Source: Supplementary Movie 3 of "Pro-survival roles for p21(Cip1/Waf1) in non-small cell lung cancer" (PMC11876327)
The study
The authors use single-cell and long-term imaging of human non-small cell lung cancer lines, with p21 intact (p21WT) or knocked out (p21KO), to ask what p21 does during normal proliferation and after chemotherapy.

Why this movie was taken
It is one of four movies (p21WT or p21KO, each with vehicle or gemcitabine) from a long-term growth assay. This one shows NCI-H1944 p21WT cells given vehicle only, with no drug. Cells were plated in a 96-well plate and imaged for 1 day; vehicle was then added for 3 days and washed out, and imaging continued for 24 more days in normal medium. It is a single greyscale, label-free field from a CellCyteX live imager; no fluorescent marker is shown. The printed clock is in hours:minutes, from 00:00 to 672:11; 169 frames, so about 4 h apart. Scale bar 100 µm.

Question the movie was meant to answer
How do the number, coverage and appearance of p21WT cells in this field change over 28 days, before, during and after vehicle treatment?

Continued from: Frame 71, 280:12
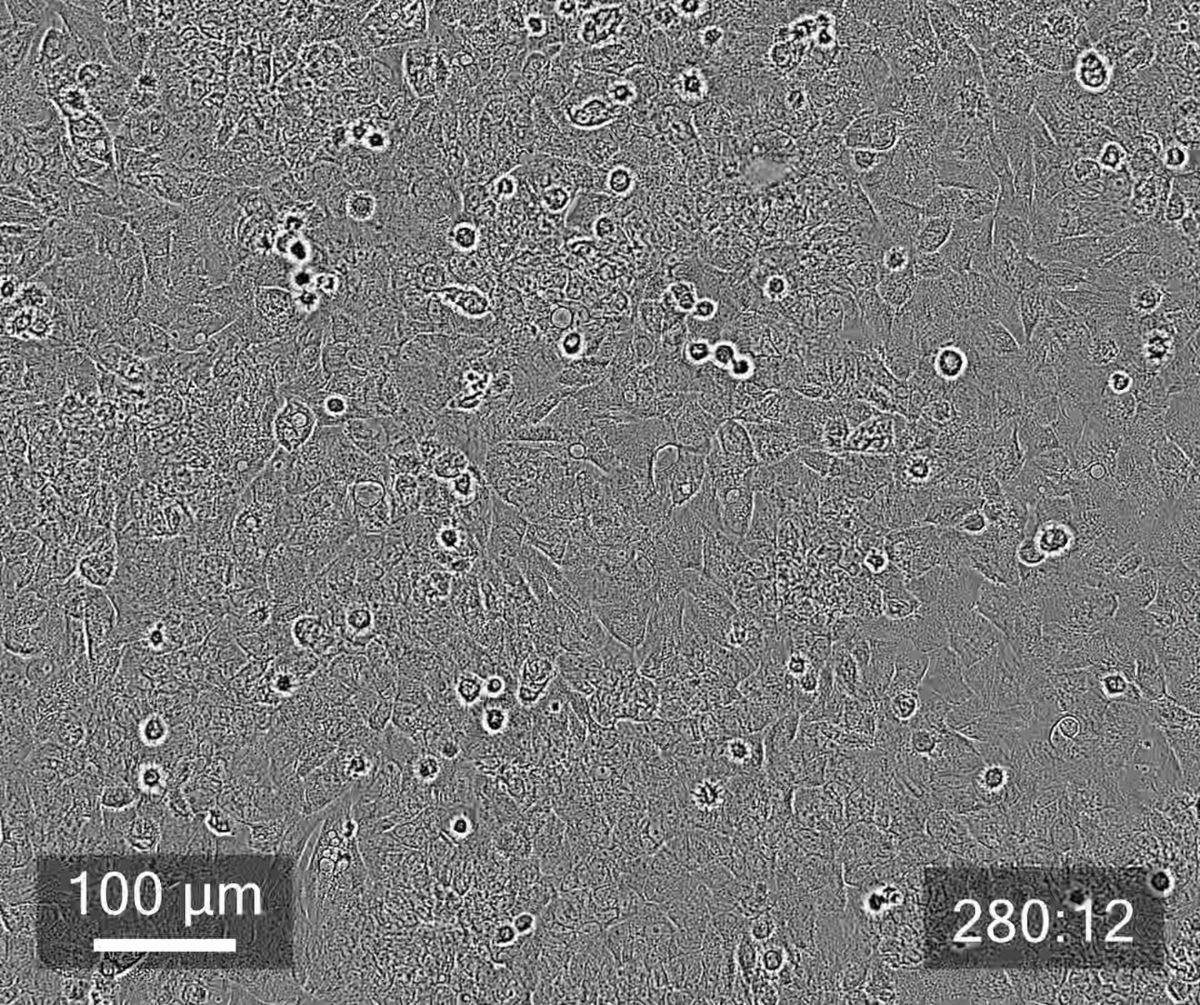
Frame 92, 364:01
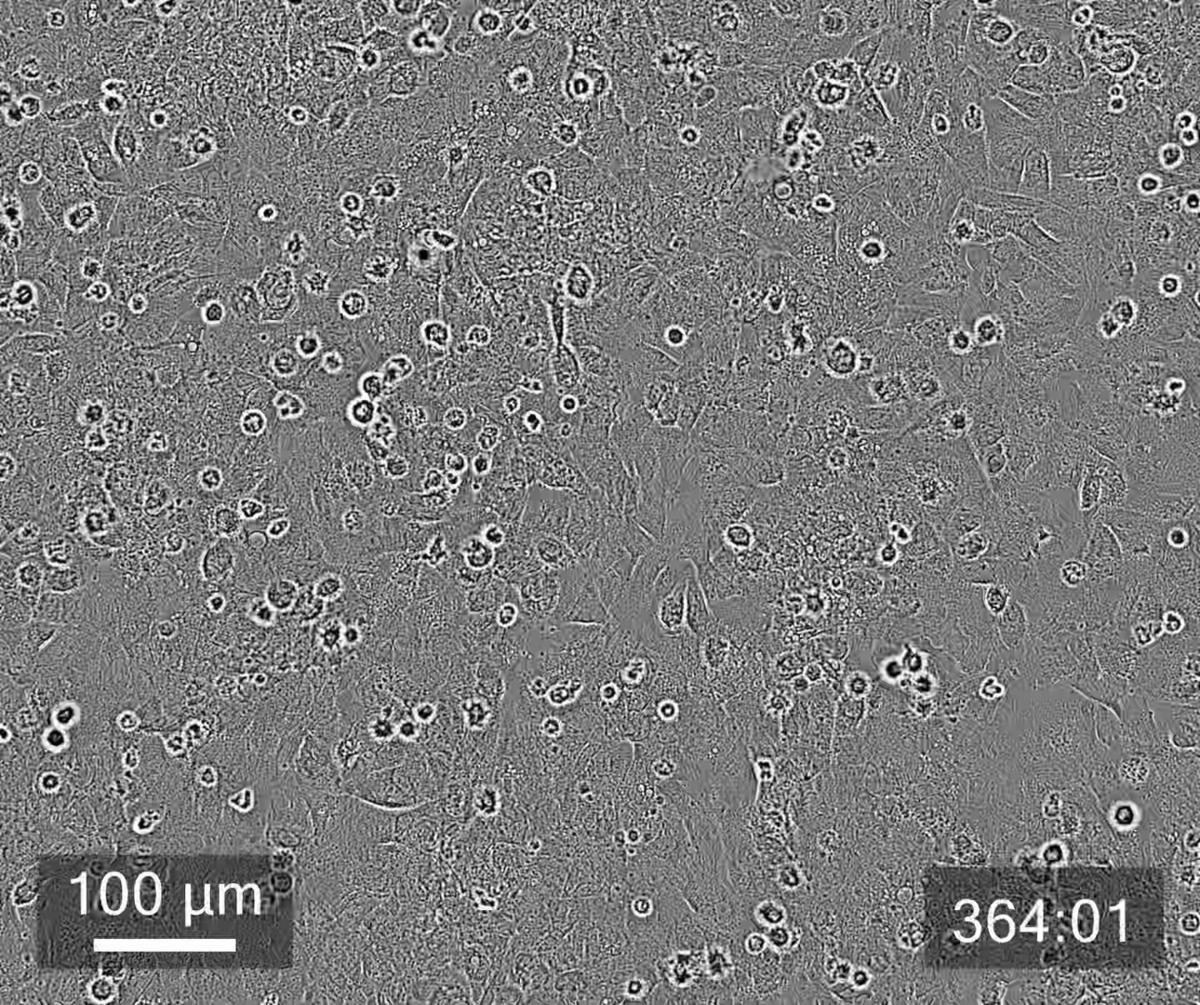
The sheet rebuilds its loose upper layer for a third time and then levels off, without opening obvious gaps. Round cells roughly double between 280:12 and about 336:03, then stay near that level to 364:01. This repeats the recovery after washout and supports ongoing supply balanced by loss, with fluid exchange periodically resetting the layer. Clumps that build to the left and at the lower right by 320:05–336:03 later loosen, leaving cells more scattered.

Some supply may come from division: a smooth, elongated cell with two dark centres at 296:08 could be separating daughters. But two large round cells at the edge of a granular area remain in place from 320:05 to 336:03, too long for ordinary mitosis, so they are more likely detaching or stalled.

Smoother patches between granular areas suggest very thin, spread cells, perhaps stretching to cover lost neighbours; small gaps cannot be excluded. One clear body persists throughout, so not all these probable vacuoles collapse quickly.

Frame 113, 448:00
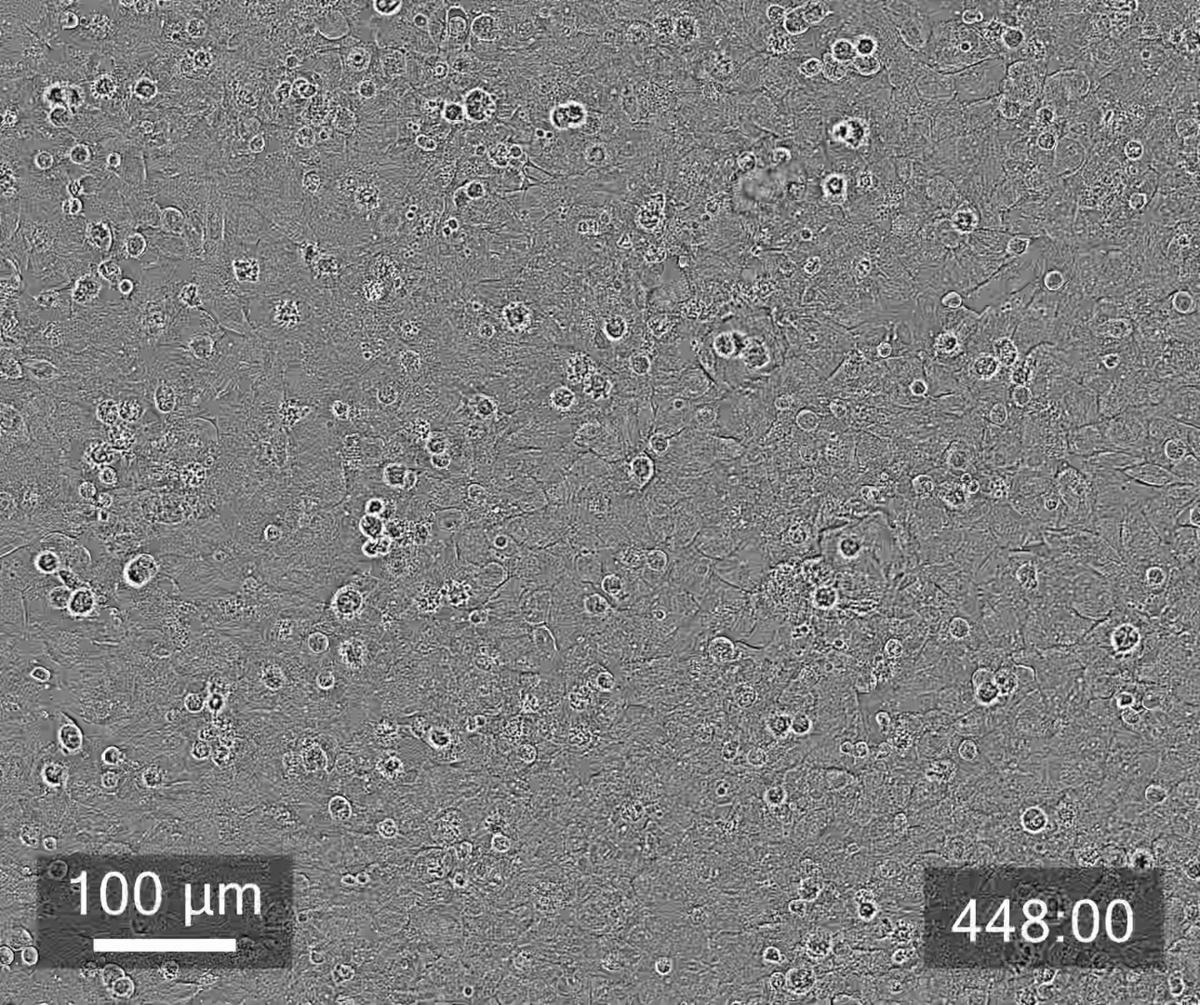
The sheet keeps feeding its loose upper layer. Round cells increase gradually from 364:01 to 436:01, singly and in clumps that re-form, so the plateau I described at 364:01 was only temporary. The adherent cells stay granular and closely packed, without obvious gaps, so the extra round cells are not explained by a collapsing sheet. Continued shedding, or division followed by extrusion, would add to the layer in this way; neither can be followed cell by cell at 4 h intervals.

By 448:00 fewer round cells are conspicuous, but this is not a third loss. The same fading appears at 440:00 and reverses by 444:00, when round cells are abundant again, so the focal plane is switching between scans; a rinse would not return its cells within four hours. The layer therefore probably keeps most of its cells.

The smooth, finely lined look of the sheet belongs to the same focal plane and is not a sudden flattening, though the lines could be edges or wrinkles of thin cells seen best there. Many of the weakly outlined round bodies look ragged or granular, more like dying or shed cells than mitotic ones. Division cannot be judged.

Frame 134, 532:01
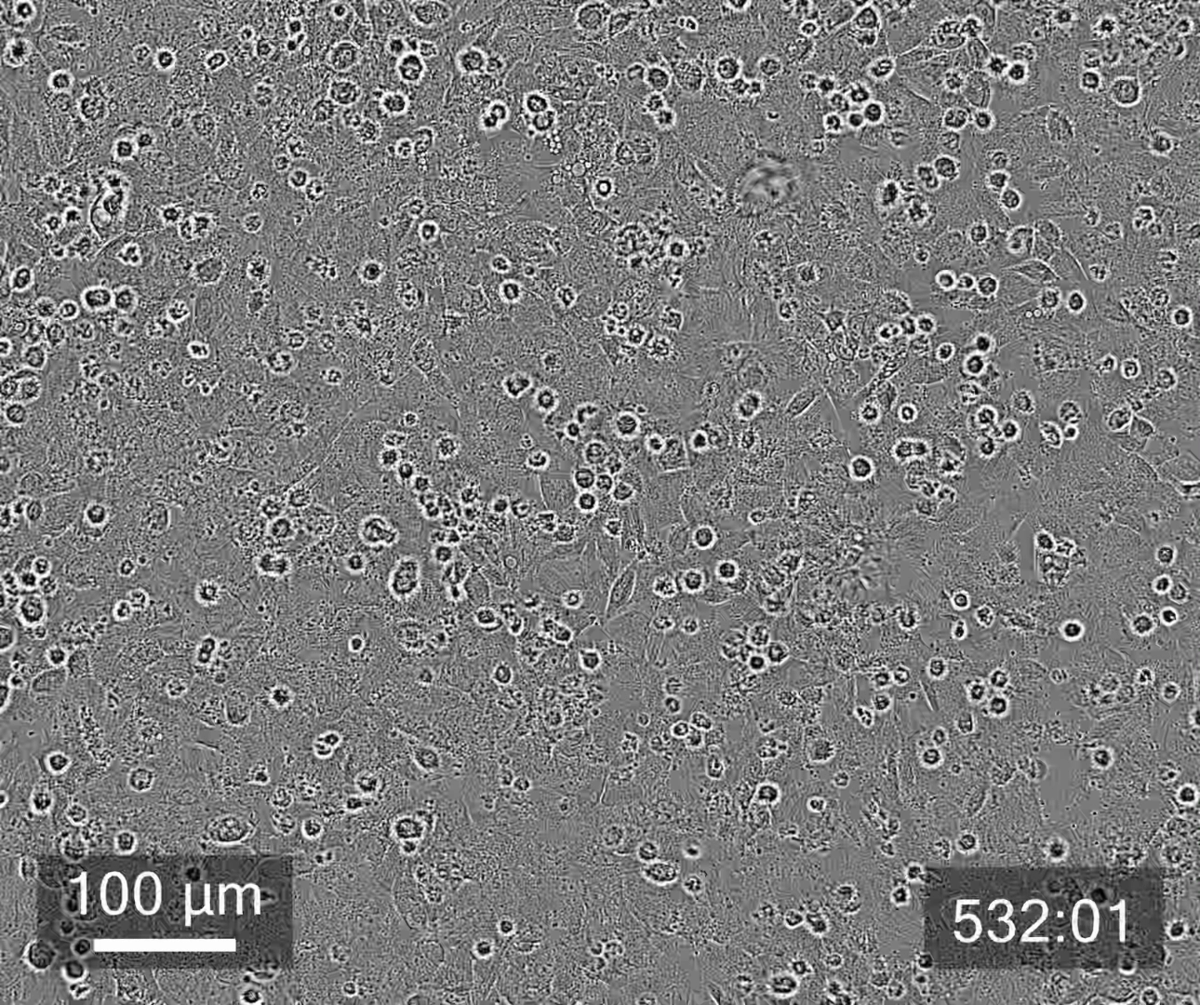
The adherent population still covers most of the field and carries a dense loose layer, which shows no further sustained rise. Round cells are abundant at 452:00 and 456:00, fade at 460:01 together with the sheet's granular texture as the focal plane shifts, and are abundant again at 464:00, so supply to the layer still balances loss.

From 464:00 to 532:01 round cells stay numerous, without a clear trend, while clusters loosen and re-form, including strings across the central sheet. Many are small, dark-centred or ragged, which fits shed or dying cells better than mitosis. Narrow, spindle-shaped cells stand out among them, as some already did in the sheet over earlier days, notably a long group right of centre at 488:01 that is no longer distinct by 504:01. They may be migrating or stretching over neighbours.

Smooth patches between granular areas become clearer from about 504:01. Very thin cells could cover them, but small gaps are possible, so continued shedding may be starting to outpace replacement locally. Neither division rate nor p21 activity can be read here.

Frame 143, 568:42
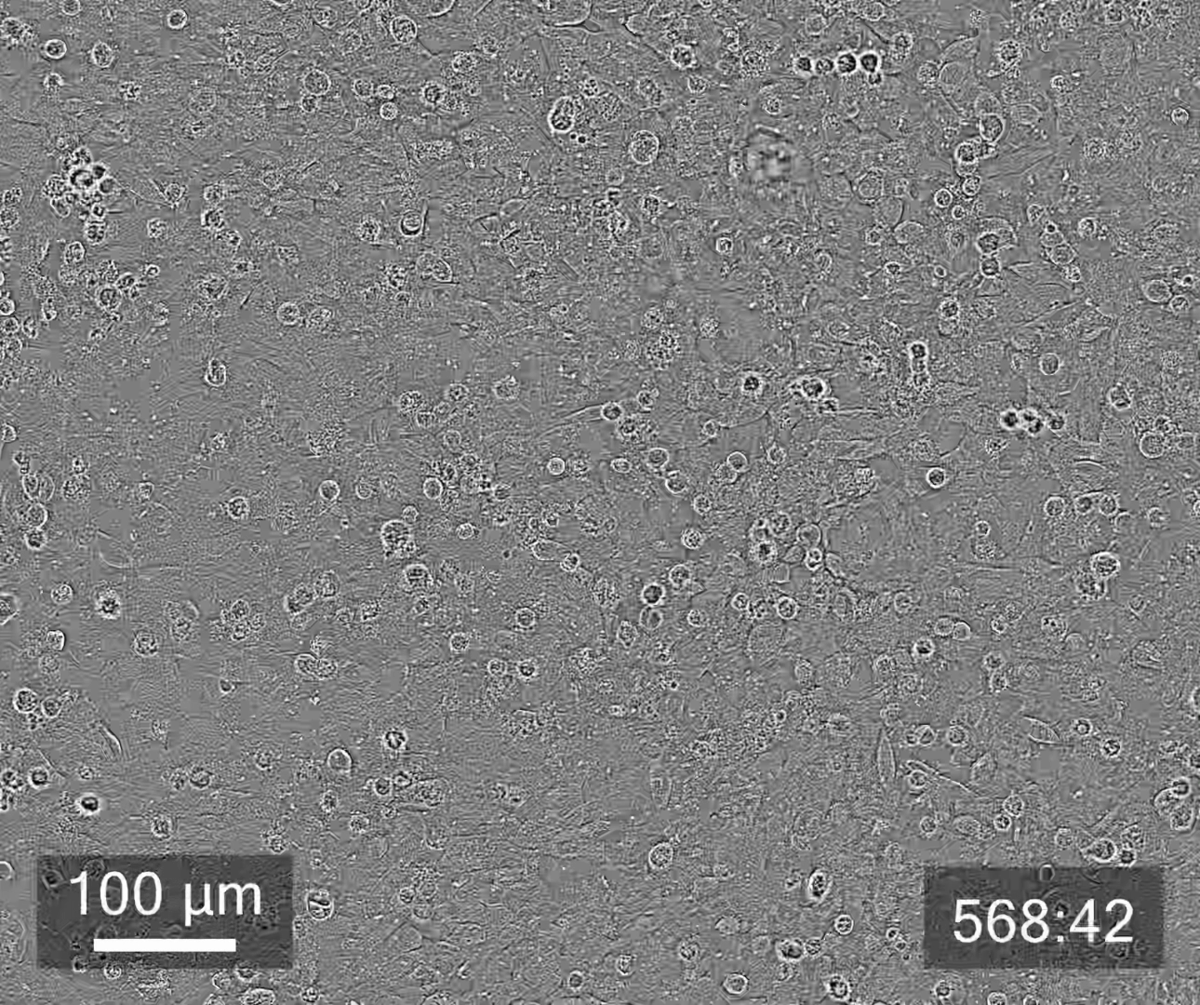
The adherent population still covers the field and keeps a dense loose layer; no real thinning is shown. Round cells stay abundant to 552:02, and the clump near the upper left tightens. At 556:02 and 560:01 halos weaken everywhere and fine lines appear across the sheet, as at 448:00, but at 564:01 the focal plane returns and the round cells are at least as conspicuous as before. The layer was therefore present throughout, and production and loss of weakly held cells remain in balance.

By 568:42 the same weak halos and fine lines are back. The clock has slipped about 40 minutes since 564:01, so the plate could have been handled, but the upper-left clump and short chains keep their places, which argues against a strong rinse. Any small loss is hidden by focus, including among the central strings.

In the out-of-focus views the fine lines cross many smooth areas, suggesting that very thin, stretched or wrinkled cells cover them; this weakens my earlier idea of gaps. Spindle-shaped cells at the lower right probably belong to this spread layer. The remaining bodies are mostly granular, without a clear mitotic burst.

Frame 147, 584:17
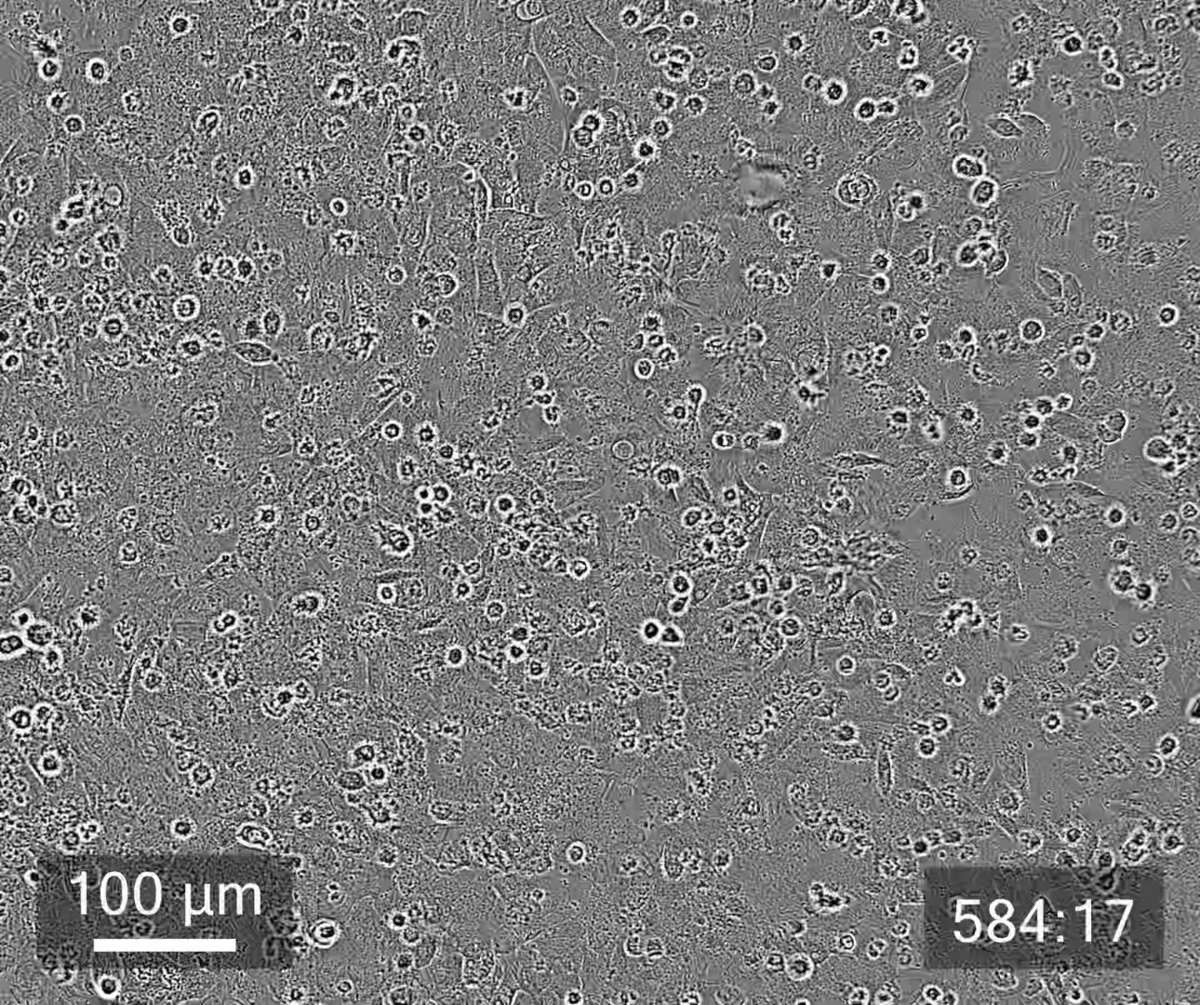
The population is holding steady at high density: adherent cells still cover the field and carry an abundant loose layer of round cells. That layer seems to surge by 572:21, shrink at 580:18 and return by 584:17, but halos and sheet texture change with it, so a shifting focal plane explains this better than cycles of shedding. Round cells are about as conspicuous at 572:21 as at 564:01, so whatever delayed the scan at 568:42 rinsed off few cells at most, in contrast to the two early losses.

Slower turnover is visible beneath this. The upper-left clump persists to 580:18 and is smaller by 584:17, as weakly stuck cells drift apart or break down. In the left part of the sheet, a spindle cell shifts slightly and becomes shorter and more lens-shaped between 572:21 and 584:17, so some cells still remodel their adhesions; another at the lower right barely moves. Close pairs of smooth round cells could be daughters or shed neighbours, so division remains unproven.

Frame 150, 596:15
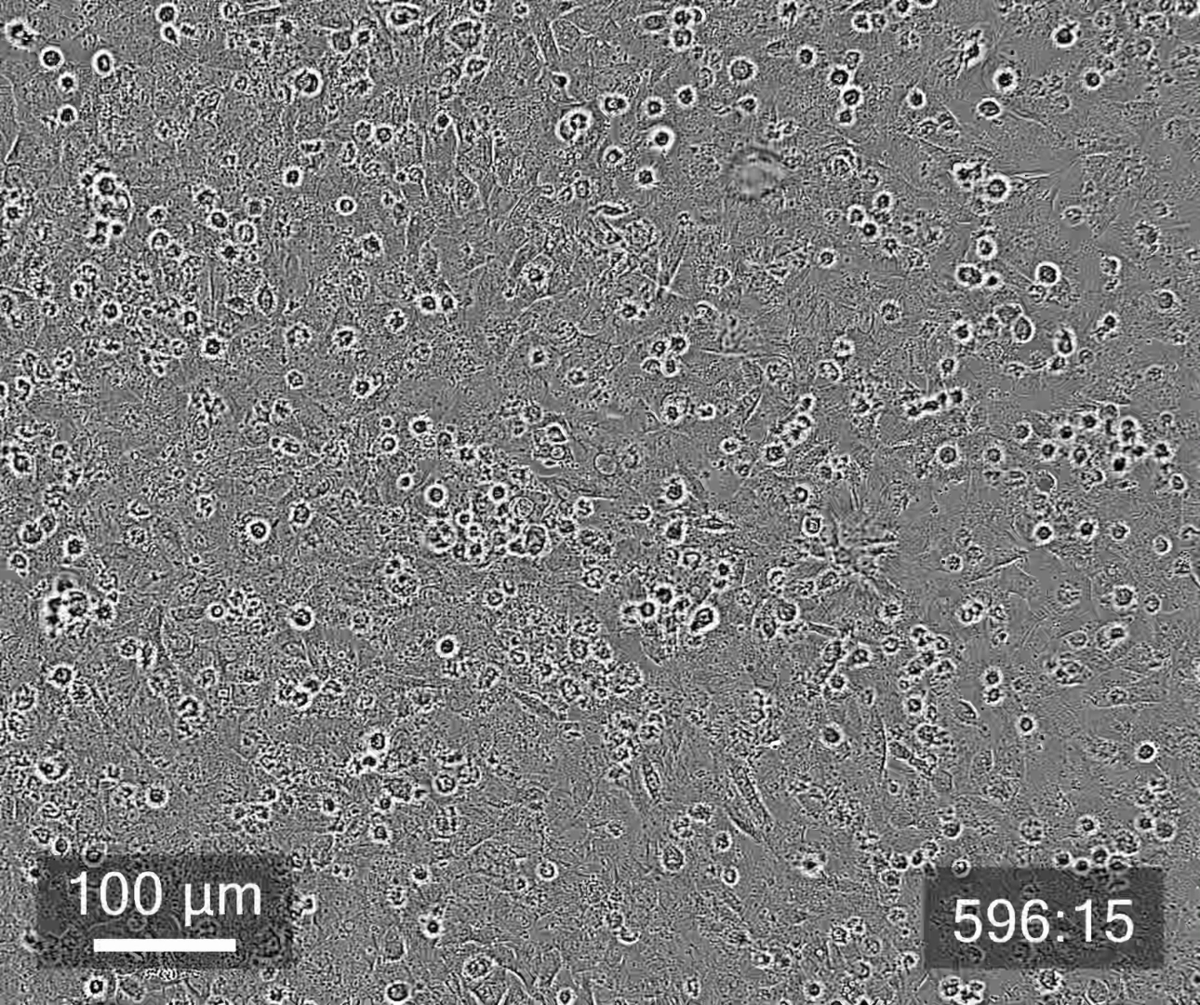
The population keeps its density while the loose layer regroups on top of the sheet. Round-cell number shows no clear trend, but cells once scattered now gather. At the left edge, a few separate round cells become a cluster by 588:16 and a compact, stacked clump by 596:15. Looser groups collect in the central sheet and near the right edge. Halos stay similar throughout, so this is more likely real movement than the focal shifts suspected earlier. Weakly anchored cells probably drift and stick on contact through residual cell–cell adhesion or sticky debris; local division is unlikely to build a clump of mostly ragged cells this fast.

The adherent cells remodel more slowly. The spindle cell in the left sheet shortens and loses its long outline, perhaps retracting or being overlain. Narrow cells lie side by side at the lower centre, and fine processes radiate from a persistent star-shaped group right of centre, suggesting a stretched layer under tension. Smooth areas remain without clear bare edges, and division is still unproven.

